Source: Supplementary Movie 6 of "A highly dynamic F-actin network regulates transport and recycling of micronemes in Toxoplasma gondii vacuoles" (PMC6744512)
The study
The authors label the microneme protein MIC2 and F-actin in the parasite Toxoplasma gondii, growing inside a vacuole in human foreskin fibroblasts, and ask what happens to the mother's micronemes (small secretory organelles) when parasites replicate.

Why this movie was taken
It is part of the live description of MIC2 vesicles and F-actin in untreated parasites. One vacuole at the four-parasite stage is filmed by wide-field fluorescence. Green is MIC2 fused to HaloTag and labelled with a fluorescent dye; red is F-actin, seen with an emerald-tagged actin chromobody. Colours are assigned for display. It is a single panel. The thin coloured lines are overlaid tracks, apparently of individual vesicles, and are not structures in the cell; the meaning of each line colour is not stated. The live wide-field images were deconvolved. A clock is printed in later frames and reads 02:00 at the end, probably minutes and seconds; the frame interval is not stated. Scale bar 5 µm.

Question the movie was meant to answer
Do MIC2 vesicles move within a living vacuole, and if so, how and where relative to F-actin?

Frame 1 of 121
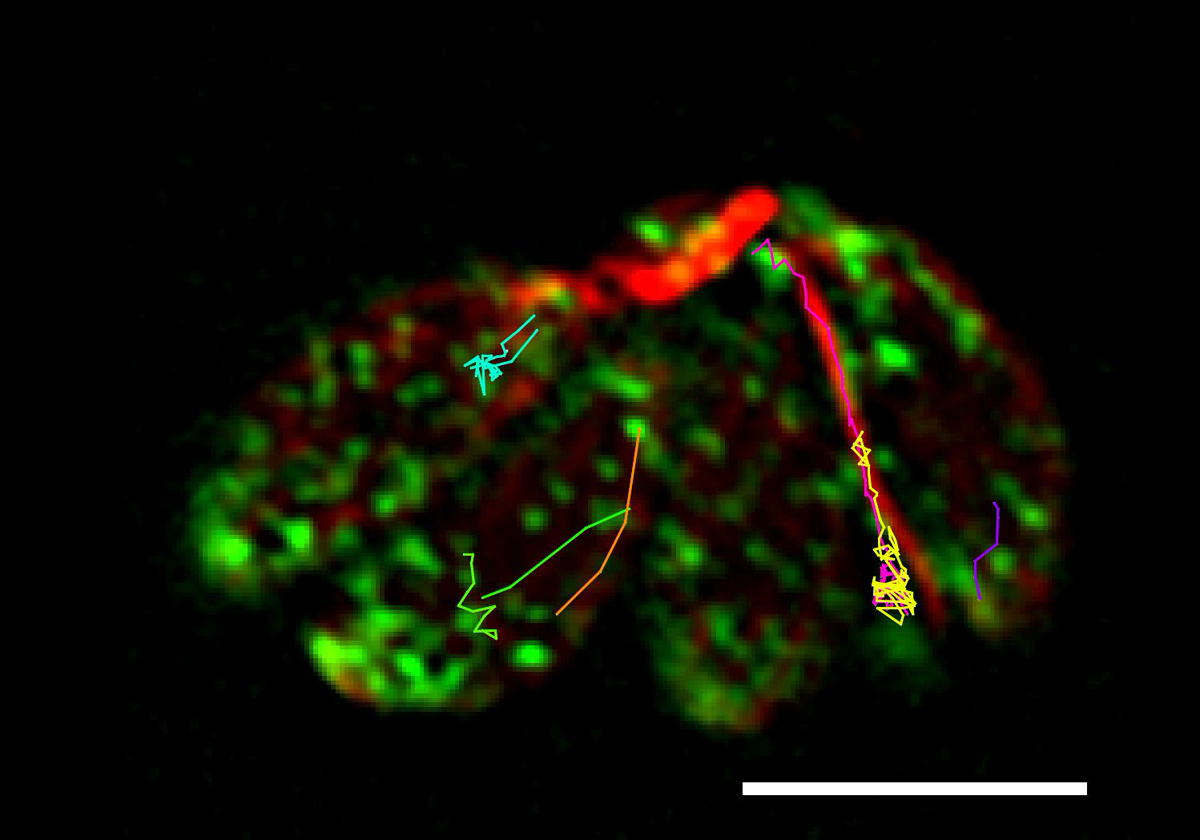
Four Toxoplasma tachyzoites share one vacuole in a fibroblast, fanned out from a common basal side where a thick F-actin bundle marks the probable residual body and the connections between them. Tachyzoites divide by endodyogeny, two daughters budding inside a mother, and in other work F-actin and myosins keep siblings connected and move material between them. MIC2 is an adhesin stored in micronemes, which normally gather at the apical pole and release it for gliding and invasion. Division raises the question of whether the mother's micronemes are remade or passed on; this movie tests whether MIC2 vesicles move, and whether they follow actin.

MIC2 is densest at the free, outward-facing poles, presumably the apical microneme stores, but many separate puncta also lie through the cell bodies and near the basal actin, so a sizeable pool sits away from the apex. No daughter buds are evident, though neither marker outlines them. A long, straight actin strand runs from near the basal bundle toward the free poles through the dark gap between the third and rightmost parasites. It is therefore probably part of the vacuolar network rather than either cell body; in other work such inter-parasite actin lies inside thin membrane tubules (PMC5375643), which wide-field imaging cannot show here. The overlaid tracks already hug this strand and end in a tangle, hinting at directed runs plus confined jitter, but one frame shows no motion or direction.

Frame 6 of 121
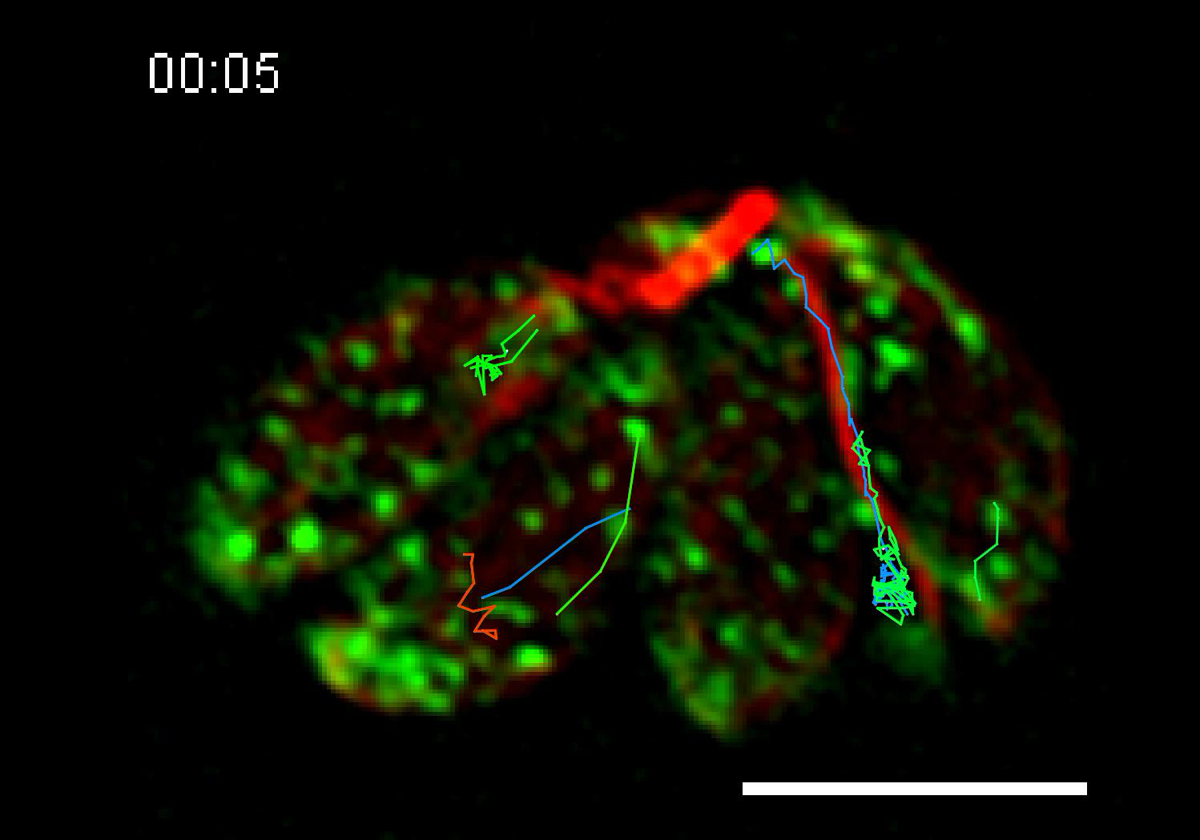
The MIC2 pool is mobile on a scale of seconds, but unevenly so. The clock advances one second per frame, and within these five seconds many puncta in the cell bodies, especially in the leftmost parasite, shift and regroup, while the apical accumulations keep their place. A bright punctum toward the basal end of the neighbouring parasite, where one track begins, barely moves, as does one beside the basal end of the long actin strand. Perhaps these vesicles are tethered or paused; the rest probably jiggle by diffusion and weak cytoskeletal pulls, with some apparent regrouping caused by vesicles changing focus.

The strand and basal bundle persist, so a stable actin route is available, and one untracked punctum moves beside it. It starts at the strand's edge facing the third parasite and advances about 0.6 µm toward the free end, at roughly 0.1 µm/s. That suggests apical-directed traffic, though it could lie just inside the third parasite. The tracks do not grow, so they seem to be whole trajectories drawn in advance. If each step is one second, the longest steps approach 1.4 µm/s, fast enough to suggest motor transport, probably by myosin if on actin.

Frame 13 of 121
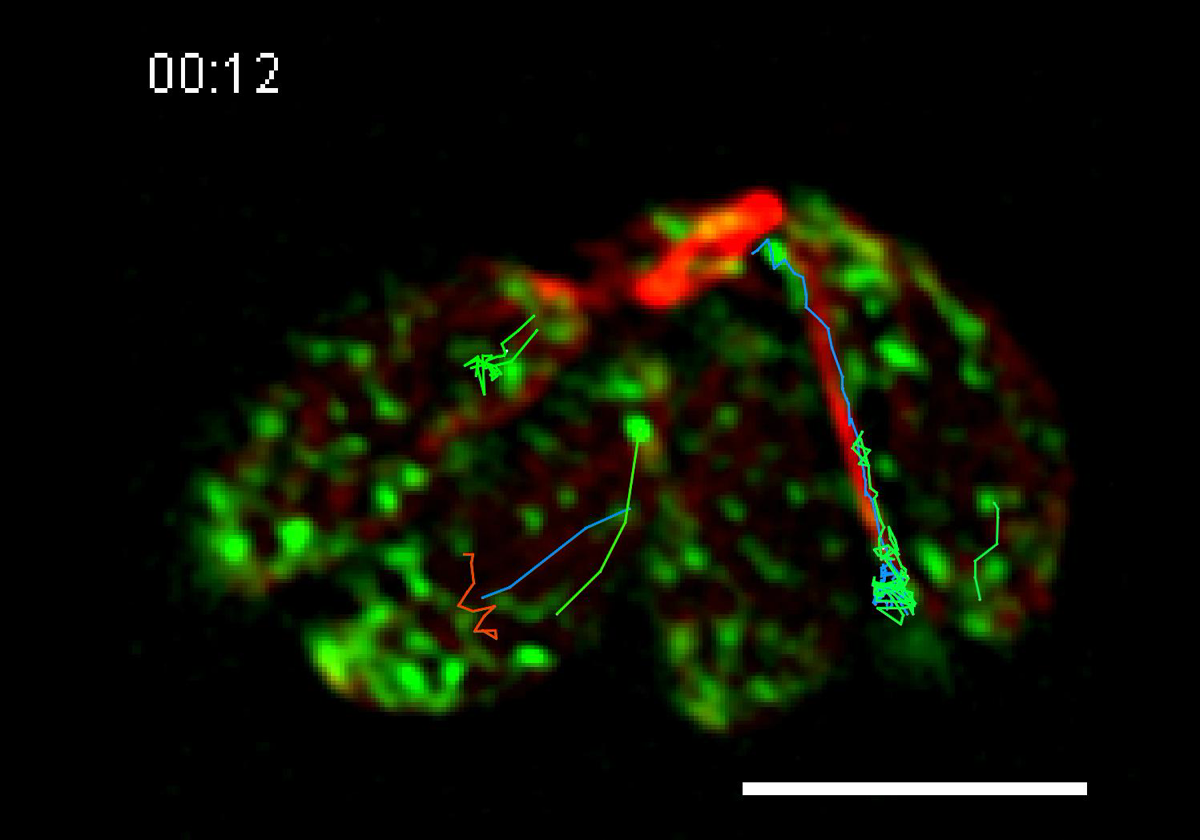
One MIC2 vesicle now makes the directed run that earlier frames only hinted at. In the parasite second from the left, a marker appears on a track at mid-body at 00:08 and reaches the track's end near the apical MIC2 store at 00:11. It covers about 2.5 µm in three seconds without reversing, and its longest step confirms the earlier estimate of about 1.4 µm/s. A straight, fast, one-way run suggests a motor, probably a myosin, rather than diffusion. The vesicle is dim, however, so I rely partly on the authors' tracking. A faint, lengthwise F-actin band lies along and just beside part of the path from 00:07 to 00:11 and weakens at 00:12. It is far fainter than the long strand, but its place and timing make a short-lived actin track plausible; overlap does not prove the vesicle used it.

The bright basal punctum in the same parasite stays put, so transport is selective or intermittent. The long actin strand persists basally while its last micrometre toward the free end disappears between about 00:08 and 00:12, through disassembly or by leaving focus, so my "stable route" holds only for its basal part.

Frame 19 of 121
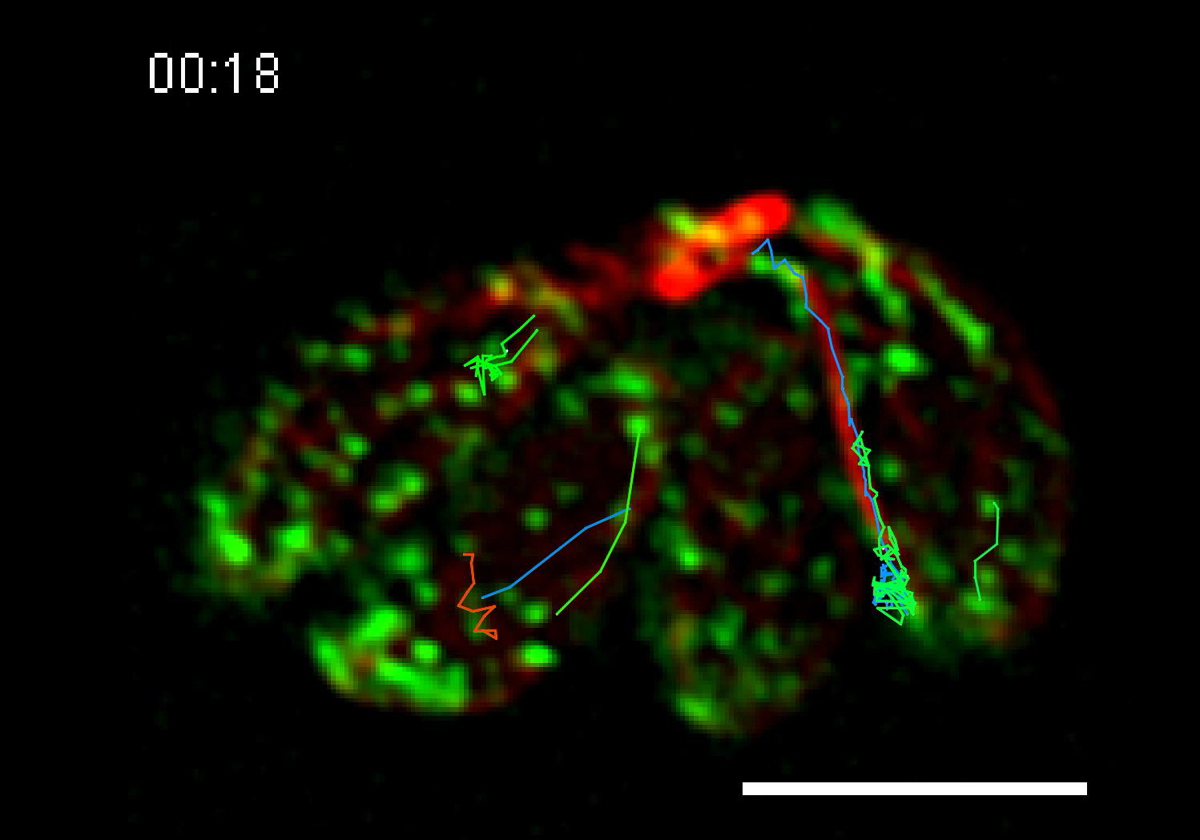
No new long-range run shows in these six seconds; the MIC2 vesicles mostly shuffle locally while the F-actin around them remodels. In the leftmost parasite, the bright punctum beside the small track tangle holds its place for several seconds, then shifts and dims by 00:18, so it has either moved away or left focus. The second parasite's basal punctum and the one at the base of the long strand still linger, which favours tethering or pausing over free diffusion.

The actin band along the leftmost parasite's inner side breaks into fainter pieces, and its basal patch weakens, probably through filament turnover. Meanwhile a faint actin line shows from about 00:15 along the second parasite's edge, beside the lingering punctum and its track. It may be a transient route there, though it is close to the detection limit. The long strand persists. The chromobody signal is fading across the whole vacuole, probably by bleaching, and the strand's slight dimming here is little more than that, so it gives no sign of disassembly.

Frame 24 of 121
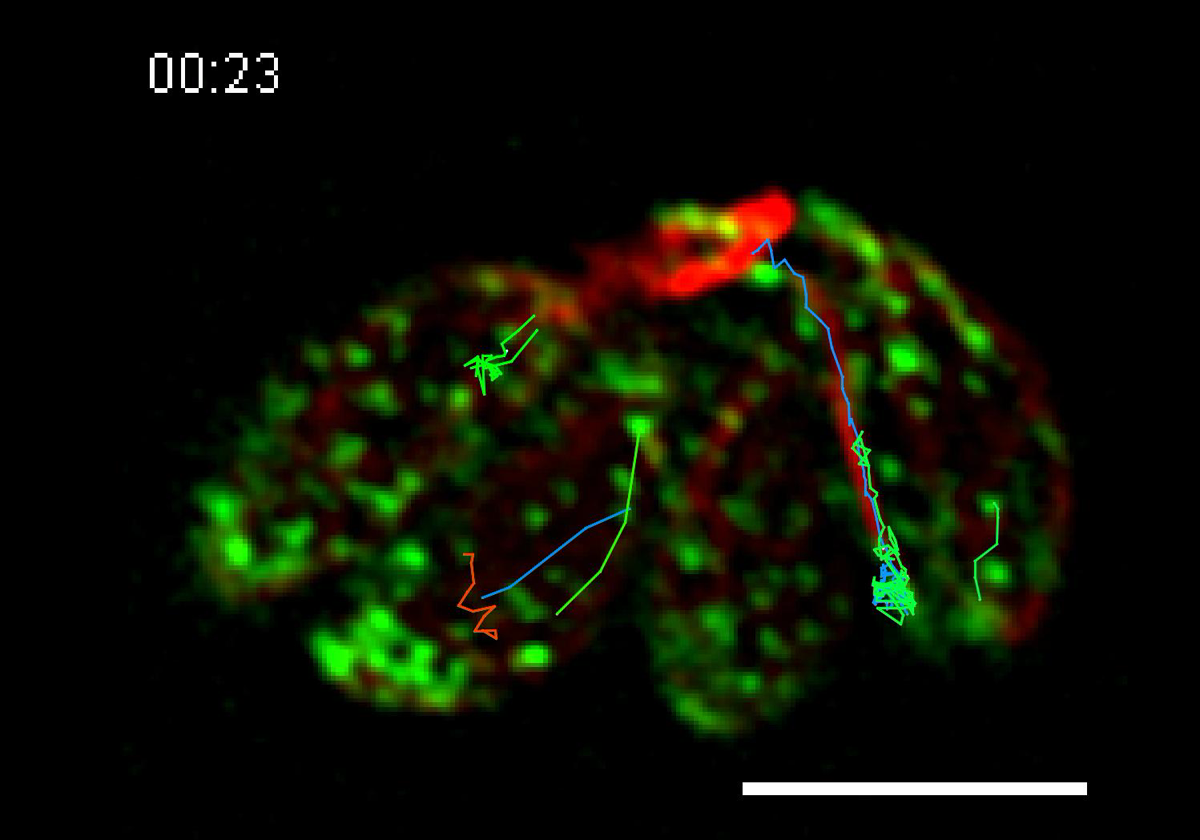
The vesicles again make no clear long-range run; the more noticeable change is in the F-actin. Over these five seconds the basal bundle reshapes from separate thick patches into a more continuous loop, with MIC2 signal along its outer edge, and its extension toward the leftmost parasite thickens. This fits filaments being continually rearranged in the residual body and its connections, though a slight tilt or focus shift could contribute.

The long strand stays in place but thins where it meets the bundle, by somewhat more than the general fading of the actin signal, while its middle changes less. Its link to the residual body is therefore being remodelled too. The MIC2 punctum at its base becomes compact and bright beside the bundle without travelling along the strand, so the strand alone does not ensure transport; motor engagement or release from a tether may be limiting. The second parasite's basal punctum also stays fixed, while the faint actin line beside it weakens. In the third parasite a faint curved actin line emerges from about 00:21, with MIC2 puncta close by, but overlap in wide-field does not prove attachment.

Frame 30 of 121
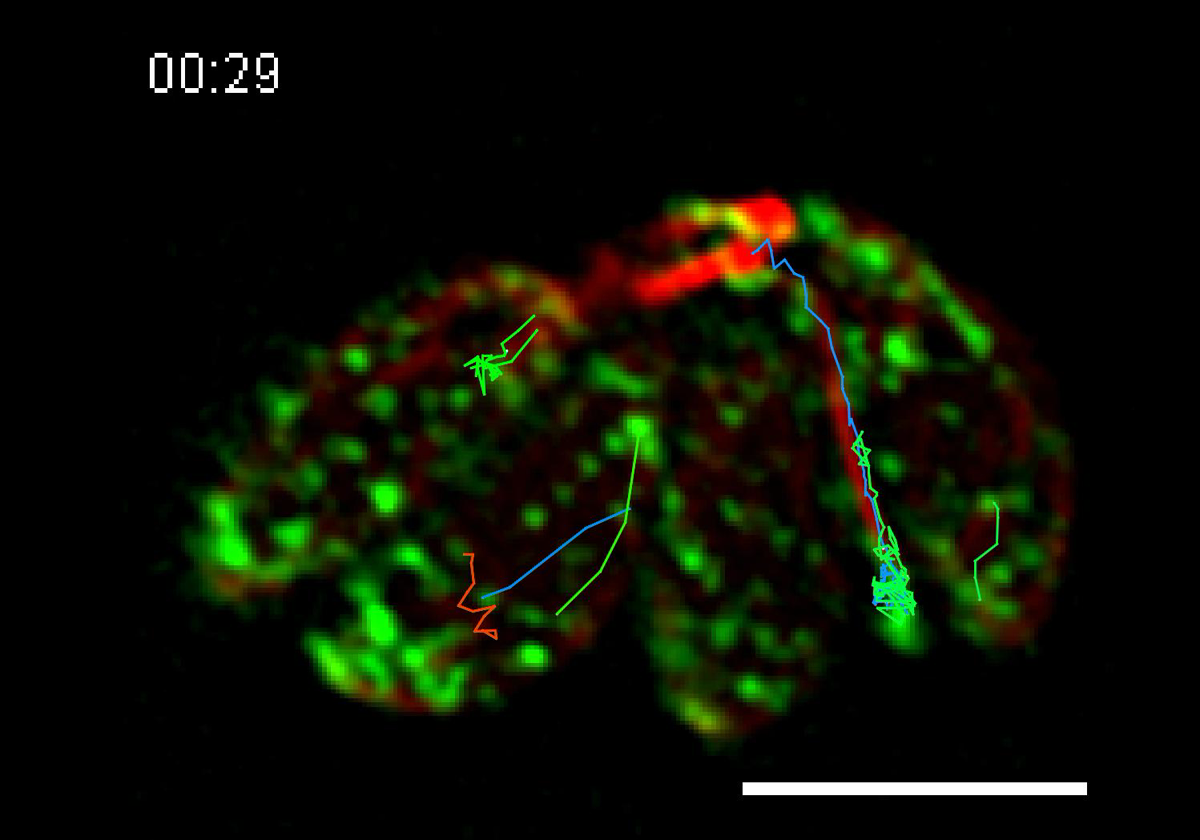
The vesicles still make no clear long run, but MIC2 redistributes at both ends of the long actin strand. The punctum at its base dims within about two seconds and gives way to a diffuse signal along the basal bundle, with no vesicle visibly leaving up the strand; it may have dispersed, moved along the bundle or left focus, so any tethering there was short-lived. At the strand's free end, MIC2 builds up from about 00:26, just beyond the tangle of tracks. It lies in the gap between the third and rightmost parasites, not in either one's apical pole, so it is probably held in or on the inter-parasite strand. Diffuse MIC2 was already there in the first seconds, so a cluster coming into focus explains the build-up at least as well as new arrivals.

The second parasite's basal punctum still holds, briefly broadening before a smaller spot shows beside it, perhaps a neighbouring vesicle rather than a split. Its apical store shuffles internally without dispersing, suggesting retention without rigid anchoring. The basal loop's lower arm straightens while the third parasite's curved actin fades, so fine filaments look more transient than the strand.

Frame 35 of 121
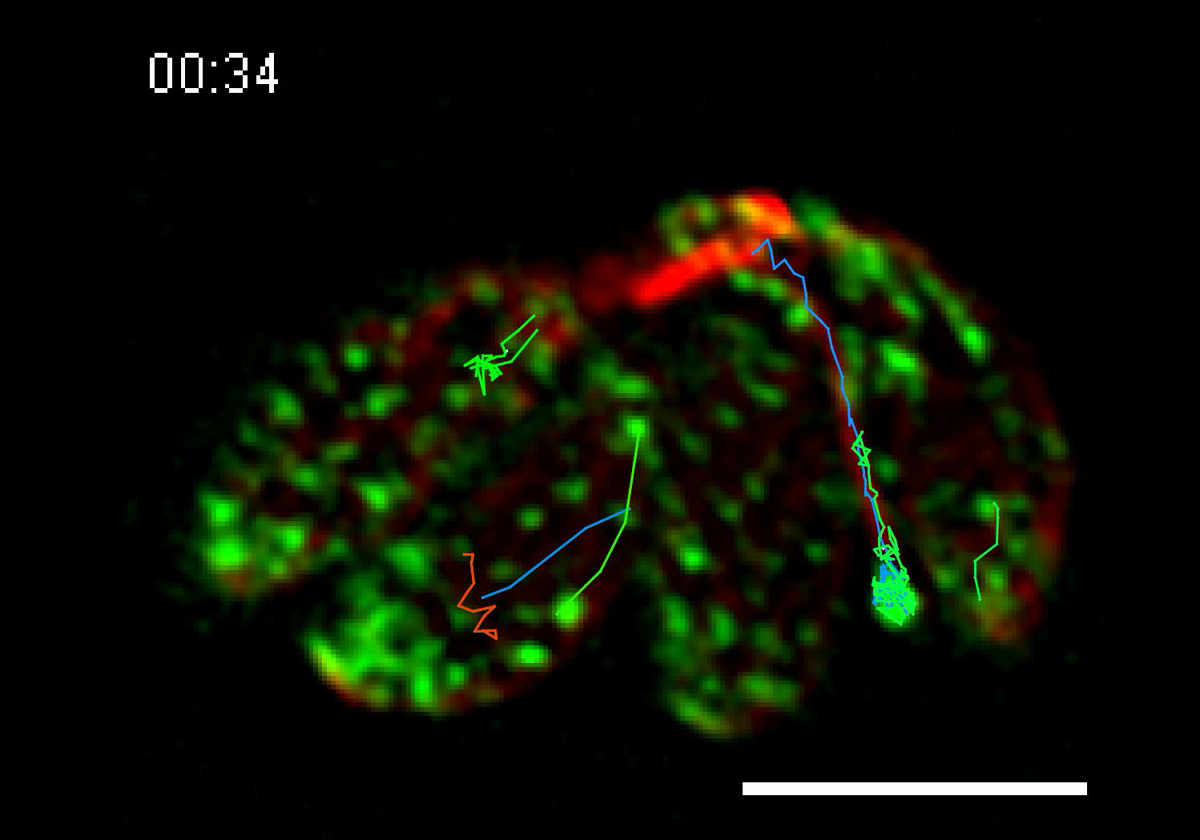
A second MIC2 vesicle makes a directed run, this time from the basal site where the second parasite's punctum has lingered. Between 00:29 and 00:32 it travels about 3 µm toward the apical end, with a fastest step near 1.3 µm/s, and is bright enough by 00:31 to follow without relying on the tracking. It then holds nearly still through 00:34 near the parasite's edge, short of the main apical store. Rest, a fast one-way run and abrupt arrest suggest motor engagement followed by capture or pausing.

A punctum remains at the starting point, smaller just after departure, so what I treated as one tethered vesicle was probably a small cluster that released a member. The path follows the side where faint actin appeared earlier, but no distinct cable lies beneath it now; myosin on fine filaments remains plausible but unproven.

MIC2 beyond the long strand's free end also draws back about 0.5 µm into the track tangle, consistent with confined movement. At 00:34 the strand's half nearest the free end dims abruptly by about a third, too fast for bleaching, so it has partly left focus or lost filaments.

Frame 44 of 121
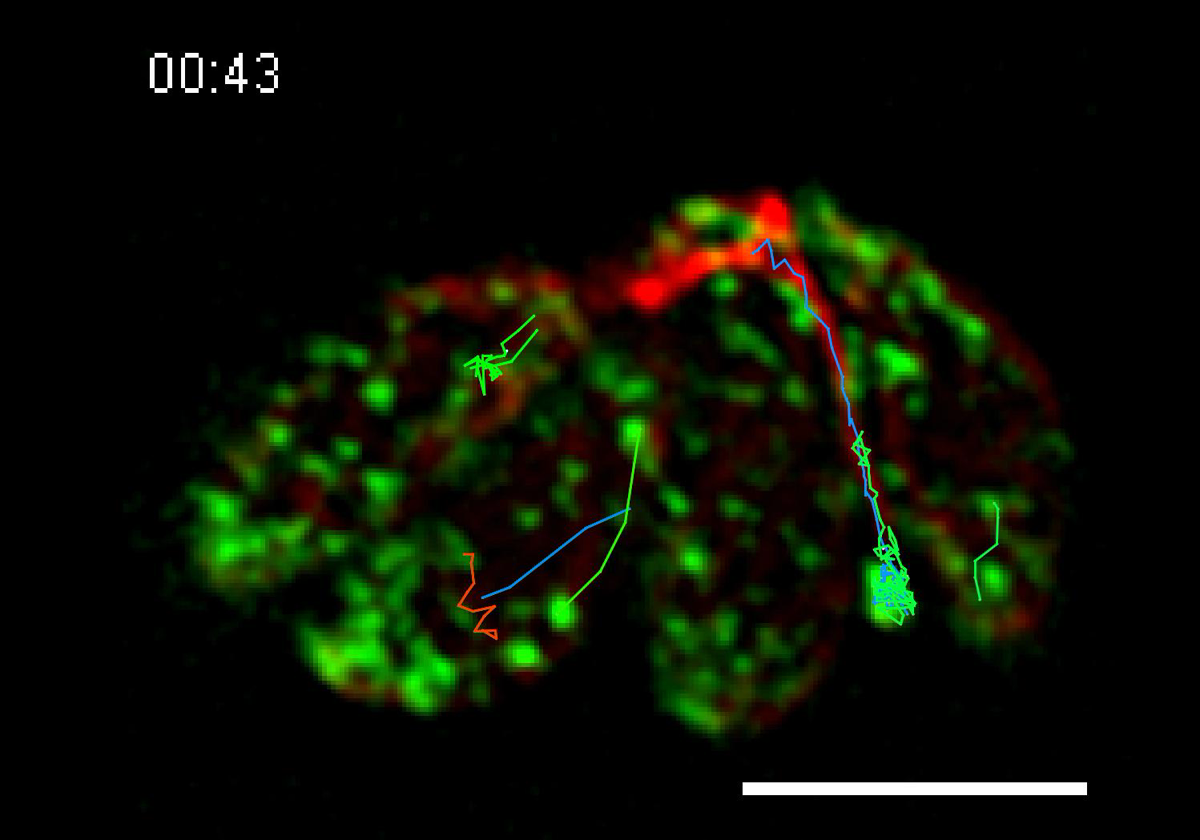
The MIC2 vesicle that ran from the basal site now stays where it stopped, so its arrest looks like capture rather than a brief pause. Over these nine seconds it shifts only about 0.1 µm, compared with about 3 µm in its three-second run, and the bright punctum next to it shifts by a similar small amount in the same direction. That suggests both are held by the same structure, perhaps the cortex or a cytoskeletal anchor, and move with slight drift of the parasite. The basal punctum also persists at the departure point, still compact and bright, which supports the idea of a small cluster.

The long actin strand now strengthens from its base: the part next to the bundle nearly doubles by 00:43 while the part near the free end stays weak or fades. Filaments are probably being added or bundled outward from the residual body. No vesicle visibly runs along the strand, and the MIC2 at its free end stays confined. The basal bundle remodels from a smooth bar into a more uneven, arched one. A faint curved actin band appears beside the leftmost parasite's tangle by 00:43, perhaps a transient filament array.

